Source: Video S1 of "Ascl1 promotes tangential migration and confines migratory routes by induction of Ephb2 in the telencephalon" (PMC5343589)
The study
The authors use in utero electroporation to put expression constructs for transcription factors, including Ascl1, into the embryonic rat or mouse telencephalon, and examine how the electroporated cells migrate.

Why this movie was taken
It is the control of a pair of slice recordings, the other being of Ascl1-electroporated cells. The empty vector US2 and a GFP plasmid were co-electroporated into the dorsal telencephalon of E15.5 rats. Two days later (E17.5) coronal brain slices were cultured and imaged on an inverted microscope. One panel, greyscale: bright signal is GFP in electroporated cells. LV marks the lateral ventricle, with a white line drawn beside it. A yellow arrowhead points out one cell chosen by the authors. Frames are 6 min apart; the printed clock runs from 5 h to 11 h of recording. Scale bar 100 µm.

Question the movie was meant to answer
Do control GFP-positive cells move in the slice, and if so in what direction relative to the lateral ventricle and how fast?

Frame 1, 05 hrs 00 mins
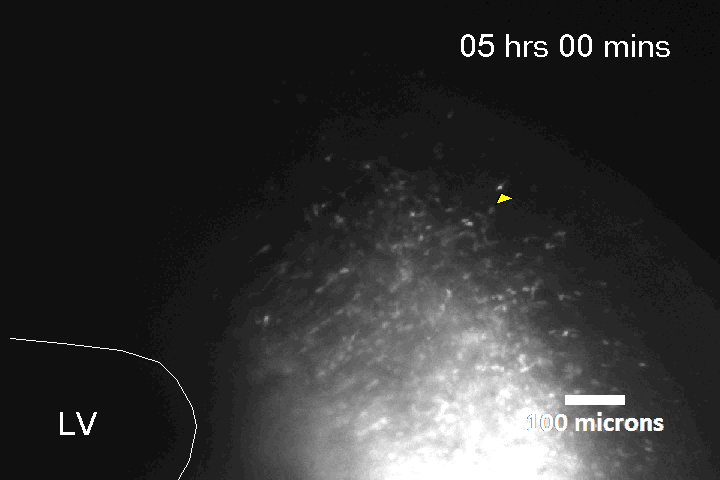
The embryonic rat dorsal telencephalon builds cortex from the inside out. Radial glia lining the lateral ventricle divide, and their daughters pass through the subventricular and intermediate zones toward the cortical plate beneath the pia. In other work, newborn projection neurons are first multipolar and slow, wandering sideways, up and down (PMC4231986), then become bipolar and climb radial glial fibres, the soma following an anchored leading process in jumps (PMC7644909).

Electroporation reaches progenitors touching the ventricle, so GFP two days later marks them and their recent descendants. With only the empty vector added, these cells should show the baseline against which Ascl1 is judged: whether they move, which way and how fast.

Five hours into recording, many labelled cells already lie away from the ventricle. They are packed into a saturated mass deep in the wall, probably germinal and intermediate zones, and thin out into scattered cells toward the pia. On the ventricular side many are slender and tilted outward, as radially aligned migrants would be; one irregular cell there instead sends a fine process toward the ventricle. The authors' chosen cell is probably the small, bright spindle just pia-ward of the arrowhead, at the outer fringe and roughly 0.6 mm from the drawn ventricular border. One frame gives position and alignment, but not whether any cell is moving.

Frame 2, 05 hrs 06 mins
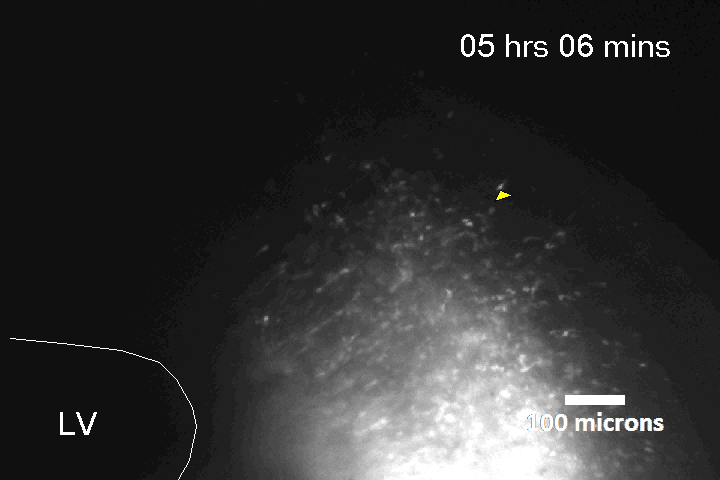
The labelled cells hold their positions over these six minutes, which is what ordinary migration predicts at this interval. A neuron averaging 10 µm per hour would advance only about 1 µm, less than this image can resolve. The spindle-shaped cell at the arrowhead has not measurably moved; only the authors' pointer has shifted slightly. The scattered outer cells and the slender, outward-tilted ones nearer the ventricle also keep the same arrangement, so no large nuclear jump is visible among the cells that can be followed.

Some thin profiles look sharper or longer, including a faint strand among the outer cells. Leading processes do extend and retract within minutes in other slice recordings, but a small change in focus would look the same, so I would not call this growth yet. The stillness does not mean the cells are stationary: nuclear advance in radial migrants is known to alternate with pauses, and judging speed or direction here needs longer intervals.

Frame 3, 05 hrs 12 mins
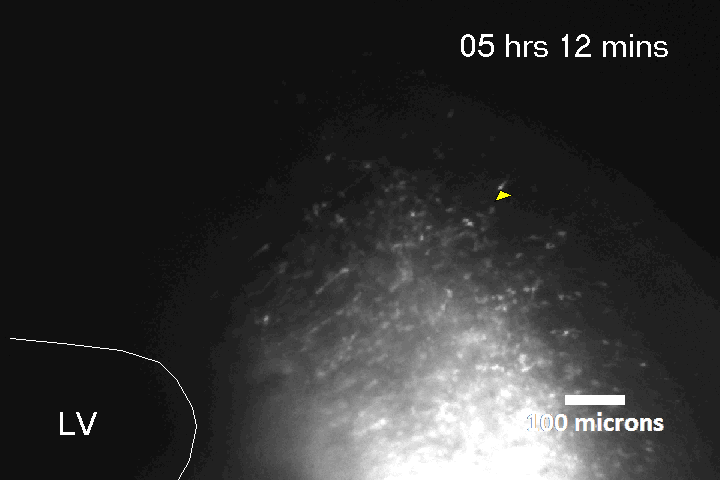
The labelled cells still make no measurable advance, so twelve minutes of recording fit either a pause in nuclear movement or steady migration too slow to resolve, about 2 µm at 10 µm per hour. The spindle-shaped cell at the arrowhead, the paired bright bodies just deeper than it and the compact cells bordering the dense mass keep their spacing, which also argues against the slice drifting as a whole.

Thin processes change more than cell bodies do. The slender profiles on the ventricular side now read as more continuous lines, while the faint outer strand that had sharpened six minutes ago has dimmed again. That reversal weakens the case for its growth and makes a small focus shift the likelier cause, though brief extension and retraction remains possible. The slender profiles keep their tilt away from the ventricle; this probably follows the radial glial scaffold, which is unlabelled as such here, and shows alignment rather than travel.

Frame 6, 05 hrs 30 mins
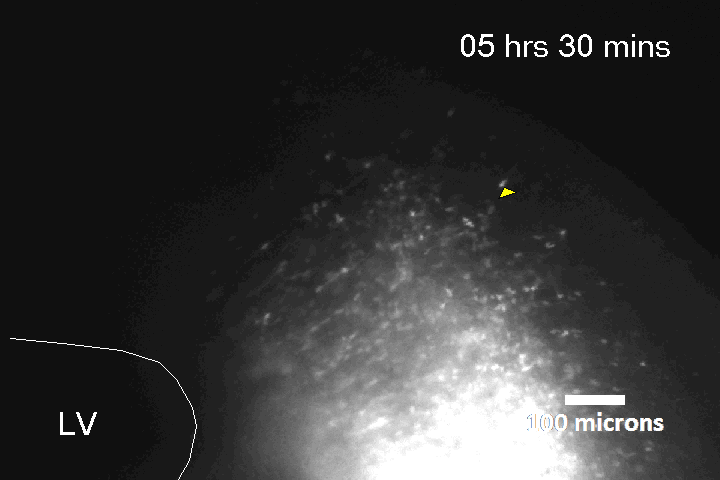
The control cell at the arrowhead begins to migrate outward. This spindle-shaped cell advances about 5-6 µm along its own axis in 18 minutes, away from the ventricle, with its short process pointing the same way. The paired bodies deeper than it keep their places, so slice drift does not explain the shift. It amounts to nearly 20 µm per hour, brisk but plausible for a radially migrating neuron, and a longer track is needed to show whether it continues.

Most other labelled cells, including the compact ones bordering the dense mass, do not advance measurably, so movement is either paused or slow. One slender cell on the ventricular side carries a compact bright spot at its outer end and a fainter strand behind it toward the ventricle. The spot, probably its soma, has been there since the start, so the cell is aligned but not travelling. The deep mass saturates more widely only at the end, with no cells visibly joining it, so this is probably a change in brightness.

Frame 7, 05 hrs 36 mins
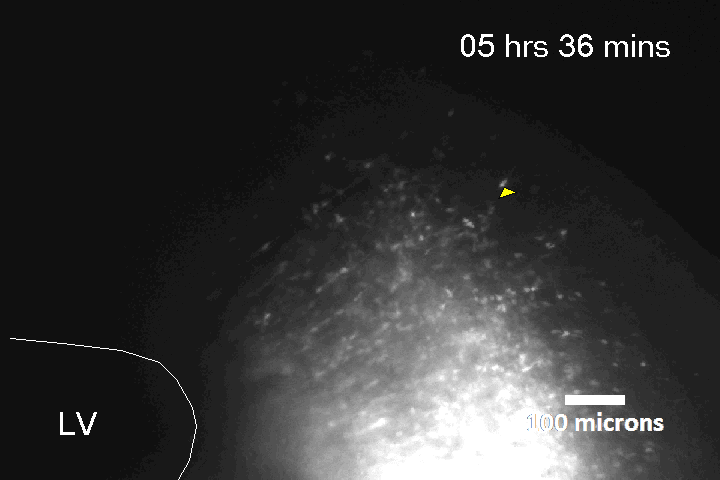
The control cells make no resolvable advance in these six minutes, so the outward movement that began by 05:30 is neither clearly extended nor reversed. The soma of the cell at the arrowhead gains no more than about 1 µm, while a faint process beyond it still points toward the pia. It could be a leading process exploring ahead of a resting nucleus, the usual two-step pattern of radial migrants, but at this brightness a small focus change alters how much of it is visible. The paired bodies deeper in also hold their spacing.

On the ventricular side, the slender cell keeps its bright spot at the same outer position, though less crisp, so its soma is parked. The saturated deep mass shrinks back with no cells seen leaving it, supporting the view that its earlier spread was a brightness change rather than cell accumulation.

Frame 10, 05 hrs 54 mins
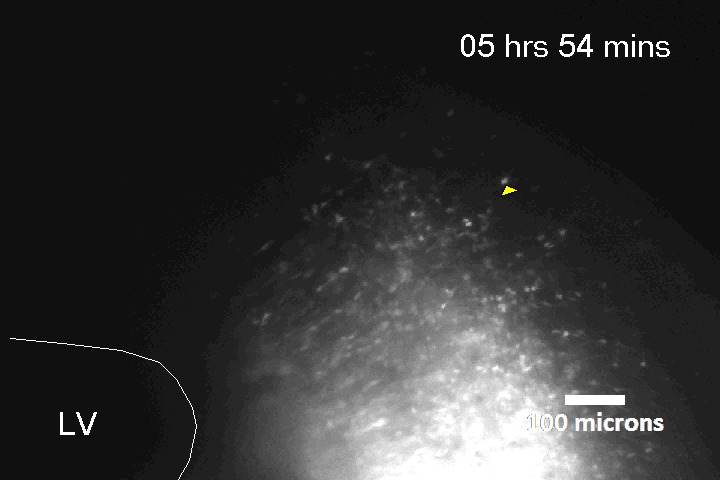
The control cell at the arrowhead continues its outward migration. It advances gradually along its long axis, by roughly 5 µm in 18 minutes, while fixed neighbours, including isolated cells nearer the pia, stay put. That is about 15-18 µm per hour, within the range expected of radial migrants, though a few micrometres is still a coarse measurement. Its body now looks more compact and its outer process is fainter. The soma may be following its leading process, probably pulled by cytoskeletal motors, but defocus could also hide the process.

The paired bodies deeper in draw closer together, suggesting they move independently or change shape. Most other cells, including the slender ventricular-side one with the bright spot, do not measurably advance, so migration is asynchronous.

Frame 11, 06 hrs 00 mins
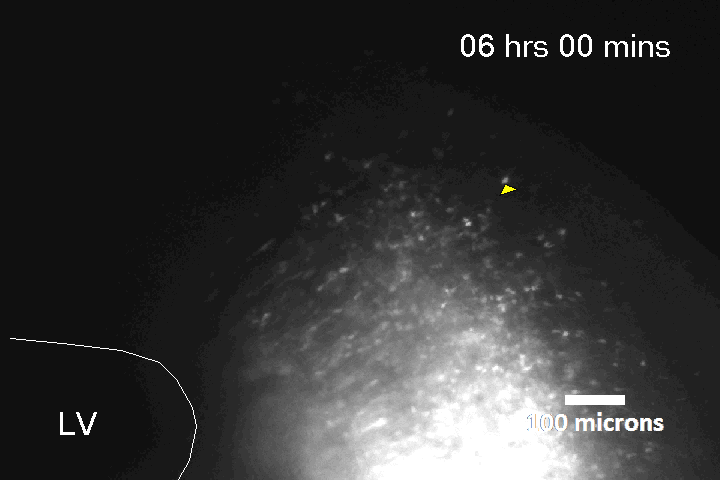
The control cells make no clear further advance in these six minutes. The cell at the arrowhead shifts by only about 1-1.5 µm toward the pia, which fits continued travel near 15 µm per hour but cannot exclude a pause. Its soma remains compact, and no long leading process stands out, so this interval does not show whether the nucleus is moving steadily or resting between steps.

The paired bodies deeper in keep their new, closer spacing, and the slender ventricular-side cell with the bright outer spot also stays in place, aligned with the radial axis but not travelling. Several neighbouring slender profiles look crisper and remain tilted outward, and one compact cell bordering the dense mass shows a short projection more clearly. Cell processes may be extending, but with the deep mass brightening at the same time, a small focus or exposure change is the likelier explanation.

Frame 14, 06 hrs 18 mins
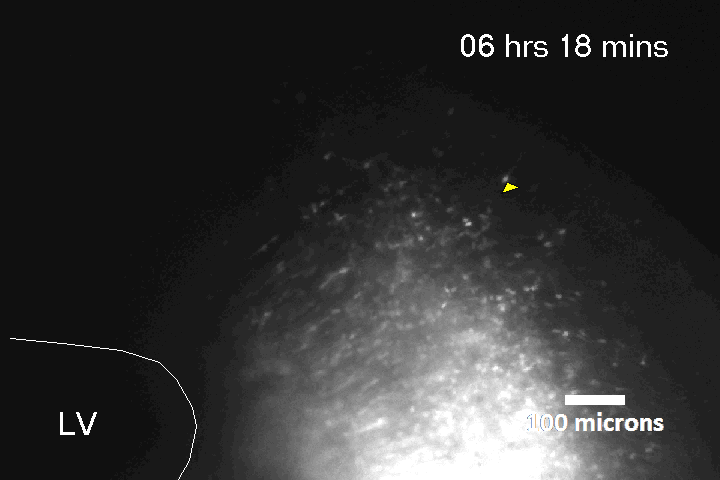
The control cell at the arrowhead now has the bipolar form of a radial migrant, with a thin leading process running toward the pia for roughly 40-50 µm ahead of its soma. The process becomes visible gradually, while the soma moves outward by at most 2-4 µm. That fits a resting or slow nucleus behind an extended process, probably steering along a radial glial fibre and preparing the next pull on the nucleus, though neither the fibre nor the motors are visible. Faint traces at 05:36 make this more likely an existing process coming into focus than 40 µm of new growth, so its apparent loss at 05:54 was probably defocus.

On the ventricular side, the slender cell's bright spot does not advance, but the ventricle-side end of the strand behind it moves outward by roughly 5 µm and the strand reads as more continuous. The cell may be drawing in its trailing process, or a second cell may be following on the same path. The paired bodies and other followed cells hold position, so migration remains slow and asynchronous.

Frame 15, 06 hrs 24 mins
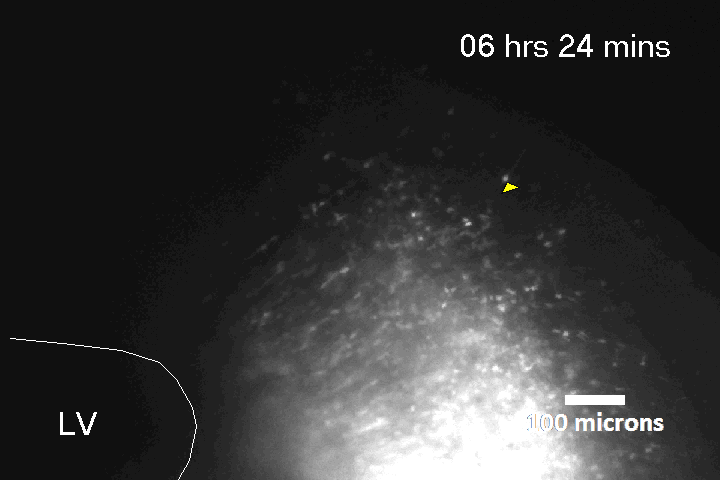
The control cells make no resolvable advance in these six minutes. The soma of the cell at the arrowhead stays in place, where travel at the earlier 15 µm per hour would have carried it only about 1.5 µm, so the frame cannot separate a pause from slow progress. Its thin leading process is still there, straight and pointing toward the pia. Persistence in the same line supports a stable process rather than a passing focus effect, and its slightly clearer far end is too small a change to call growth. The nucleus is probably resting or creeping behind an anchored process, although no adhesion or motor is visible here.

The slender ventricular-side cell keeps its bright soma in place, as it has since the start of the recording. The paired bodies and compact cells bordering the dense mass also hold their spacing, which argues against slice drift. The deep mass is slightly brighter, with no cells seen entering it.

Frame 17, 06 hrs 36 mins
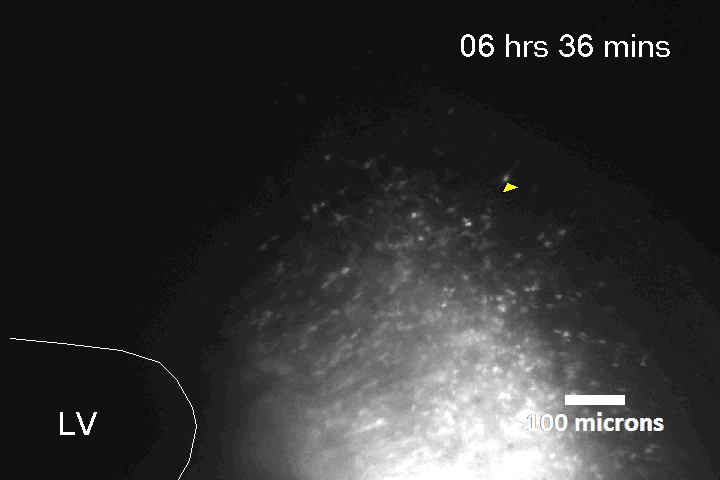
The control cells still make no resolvable outward advance. The soma of the cell at the arrowhead shifts by no more than about 1 µm in 12 minutes, although its earlier 15 µm per hour would have carried it about 3 µm. This favours a pause or slowing between steps, but only weakly at this resolution.

Its leading process still points toward the pia, but now stands out most close to the soma, while its far end has faded. In other migrating neurons, cytoplasm and the centrosome move into the proximal process before the nucleus follows, so this could be preparation for a step. However, the change comes only at the end, together with dimming and softening across the slice, so a focus or illumination shift is at least as likely, and I would not call the shorter outline retraction.

The same shift probably explains the fading strand behind the slender ventricular-side cell and the shrinking saturated mass. Its bright spot and the paired bodies stay in place.

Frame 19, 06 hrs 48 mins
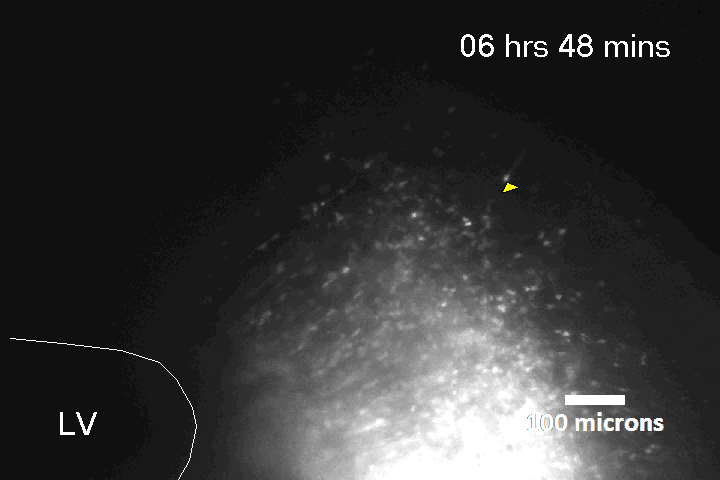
The control cell at the arrowhead is most likely in a resting phase, its nucleus parked behind an extended leading process. Its soma has not measurably moved in these 12 minutes, and has advanced by no more than about 1 µm since 06:24. At the earlier 15 µm per hour it would have covered about 6 µm by now, so a pause or marked slowing is better supported than before.

The far part of its leading process is visible again, reaching roughly 50 µm toward the pia on the same line. This argues against retraction at 06:36 and weakens the idea that cytoplasm was gathering near the soma. As the whole slice brightens too, I would not call it new growth. The process is probably held by adhesion to a radial fibre, though neither can be seen.

The paired bodies and the slender ventricular-side cell's bright spot also stay put, so there is no coordinated advance.

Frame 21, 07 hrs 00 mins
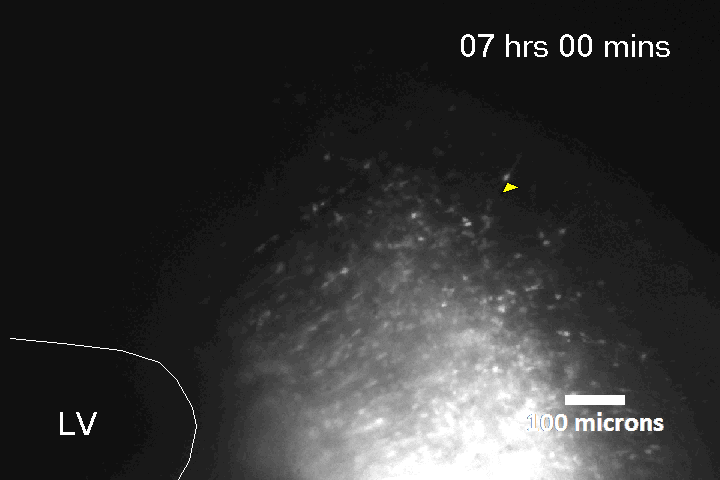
The control cells again make no clear outward advance. The soma of the cell at the arrowhead shifts by only about 1-1.5 µm, and since 06:24 its total advance is about 2-3 µm, against about 9 µm expected at the earlier 15 µm per hour. Its migration therefore looks intermittent: outward movement that slowed after 06:00, then more than half an hour of near rest from about 06:24. In other radially migrating neurons such pauses separate nuclear steps, and the extended process probably stays attached while the machinery that pulls the nucleus is inactive, though neither is visible here.

The leading process keeps its line toward the pia, but its far end is fainter and about 10 µm less of it can be followed. Deep cells blur at the same time, so defocus is likelier than retraction. The paired bodies and the slender ventricular-side cells also hold position, so the slice shows no marked drift and no collective movement.

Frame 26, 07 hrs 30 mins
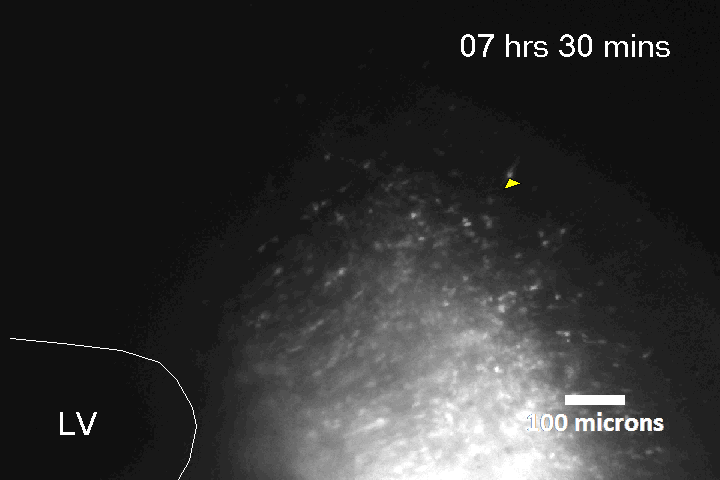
The control cell at the arrowhead has resumed outward migration after its near-rest. Its soma advances toward the pia by roughly 6-7 µm in 30 minutes, about 13 µm per hour, mostly between 07:06 and 07:24 and over several frames. The leading process keeps its line, but the visible stretch ahead of the soma shortens because the soma moves up into it while the far end stays nearly in place. This fits nuclear translocation along an anchored process better than whole-cell gliding with a growing tip, though defocus may hide part of the tip.

Other cells move too, and not all the same way. A slender cell among the fringe cells toward the dorsal pia begins to shift away from the ventricle, by about 6 µm. On the ventricular flank, the irregular cell with a fine process aimed at the ventricle becomes more compact and its soma shifts about 6 µm along that process, toward the ventricle. The slender cell with the bright spot slips ventricle-ward by about 5 µm, part of it local tissue shift. Opposite directions argue against simple slice drift. The deep mass dims with no visible exodus, so this is probably focus or illumination.

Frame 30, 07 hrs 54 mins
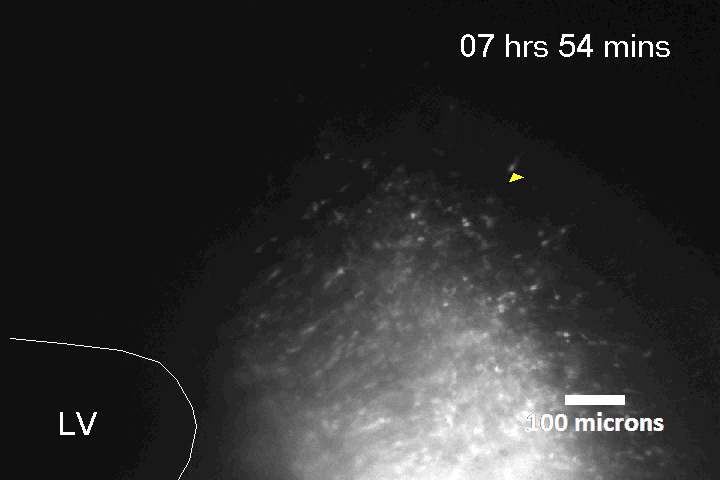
The control cell at the arrowhead keeps migrating toward the pia and now moves faster than at any earlier point. Its soma advances roughly 11-12 µm in 24 minutes, nearly 30 µm per hour on average. Almost all of this falls between 07:36 and 07:48, when it covers about 11 µm at some 50 µm per hour, with little change on either side, so the movement comes as one short jump, as nuclear steps do in other locomoting neurons. The paired bodies deeper in keep their places, which excludes slice drift.

The visible end of the leading process also moves outward, by several micrometres along the same line. This weakens the 07:30 reading of a soma climbing toward a fixed tip: tip extension and nuclear advance may now be occurring together, though the faint far end may simply be focusing differently. Actomyosin contraction and microtubule motors probably drive the nucleus, but neither is labelled.

The dorsal fringe cell edges outward another 3-4 µm. The flank cell, now a spindle, moves about 7 µm further toward the ventricle along its process, so migration is neither synchronous nor all in one direction.

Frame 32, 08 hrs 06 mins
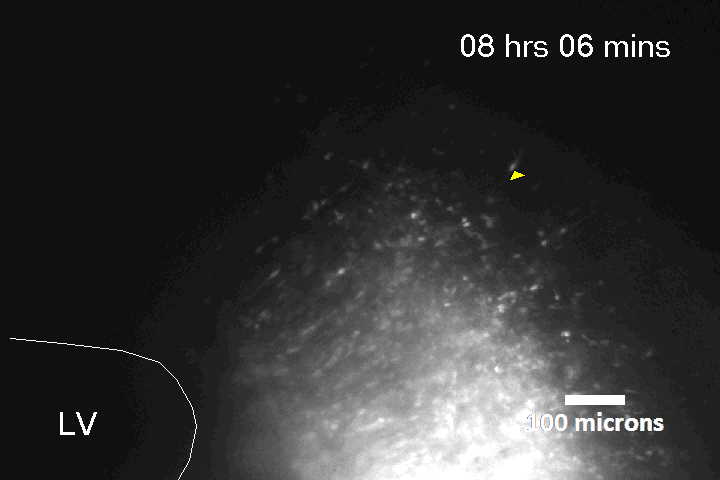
The control cell at the arrowhead has slowed again after its burst. Its soma gains no more than about 2 µm toward the pia in 12 minutes, whereas the 22-28 µm per hour of the previous interval would have carried it roughly 4-6 µm. A short pause after a nuclear step is therefore likely, although slow creeping at up to about 10 µm per hour cannot be excluded. The leading process keeps its line toward the pia, with no clear gain at its tip, so the tip extension suggested at 07:54 finds no follow-up here. The cell has probably kept its hold on a radial fibre while the force pulling the nucleus relaxes, but neither is labelled.

The paired bodies, the slender ventricular-side cell with the bright spot and the compact cells bordering the dense mass all hold position. The mass brightens only at the end, while several thin strands fade, which indicates a focus or illumination shift rather than arriving cells or retracting processes.

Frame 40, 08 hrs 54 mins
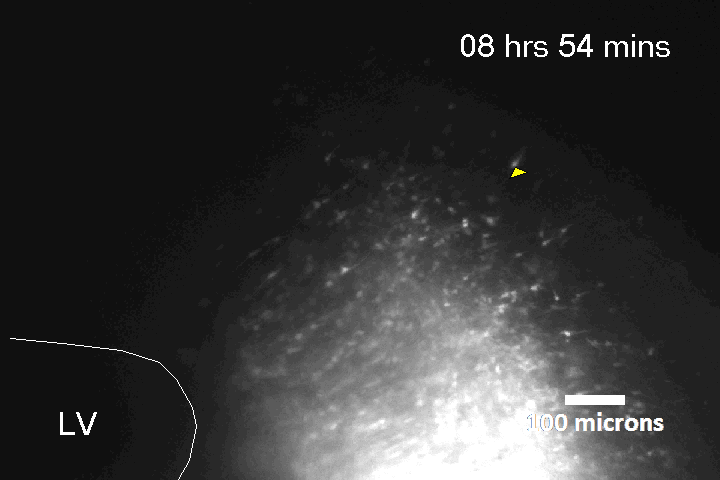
The control cell at the arrowhead continues slowly away from the ventricle. Its soma gains roughly 5-7 µm toward the pia in 48 minutes, about 6-9 µm per hour, well below its earlier burst, so the nucleus probably creeps or takes small steps behind its persistent leading process. The dorsal fringe cell gains about 8 µm outward.

The slender ventricular-side cell shifts outward by 6-7 µm, but this only returns its soma to where it lay at 05:00. It has rocked back and forth rather than migrated. A thin process, some 35-40 µm long, now runs outward ahead of it. The spindle on the ventricular flank creeps about 6 µm further toward the ventricle.

Next to the paired bodies, one tilted cell becomes V-shaped from about 08:30, with two outward arms. It may be branching its leading process to explore, though overlap with a neighbour could look the same. A compact cell at the lateral edge of the dense mass shows a long strand from about 08:36, pointing laterally; it may be a newly extended process, though clearer focus could also reveal an existing one. The paired bodies hold position, so slice drift is unlikely.

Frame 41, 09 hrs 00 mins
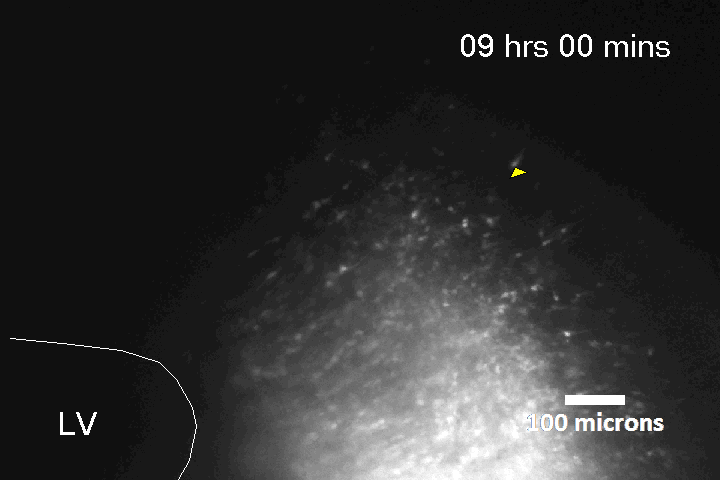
The control cells make no resolvable outward advance in these six minutes. The soma of the cell at the arrowhead stays in place with its leading process still aimed at the pia. At its recent 6-9 µm per hour it would have moved less than 1 µm, so a pause and slow creeping look alike here. The slender ventricular-side cell shows no further outward shift, while a faint process still runs ahead of its soma. The paired bodies hold position.

The strand from the compact cell at the lateral edge of the dense mass is dimmer but can still be followed for about 40 µm. Because the whole slice dims at the same time, its slightly shorter outline is more likely lost signal than retraction, and its persistence supports a real process. The dimming also relieves saturation, so separate bodies and strands now show within much of the deep mass. It is crowded with labelled cells, and none is visibly leaving.

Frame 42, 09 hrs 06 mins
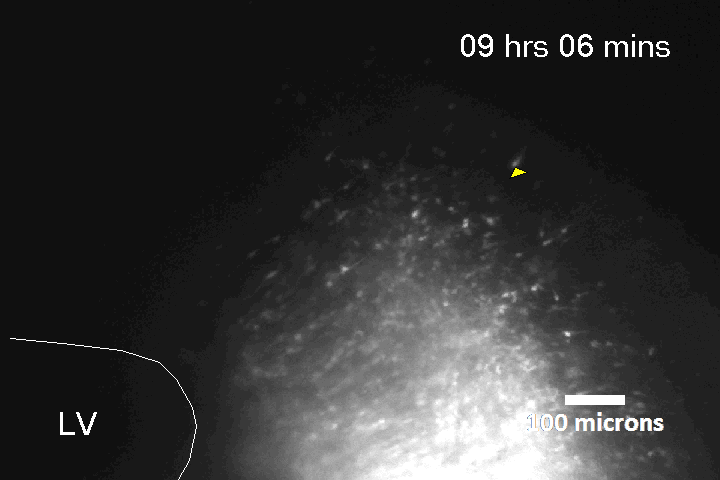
The control cell at the arrowhead makes no clear outward advance in these six minutes and still rests or creeps behind its pia-directed process. At the recent 6-9 µm per hour it would have moved less than 1 µm.

Movement starts elsewhere. A compact cell just pia-ward of the dense mass, still since 05:00, stretches along an oblique strand that leads outward from it, and its centre shifts by about 5-6 µm. A resting, compact cell may be becoming elongated and starting to translocate into its process, though stretching alone would also move its centre.

The slender ventricular-side cell shifts by no more than the measurement error, while the paired bodies stay put. Its leading process is easier to follow, straight for roughly 40 µm ahead of the soma. This supports a bipolar cell, with the process probably lying along a radial fibre, although the fibre is not labelled.

The deep mass saturates again with no cells seen arriving, so the brightening reflects illumination or focus, which may also help reveal the process.

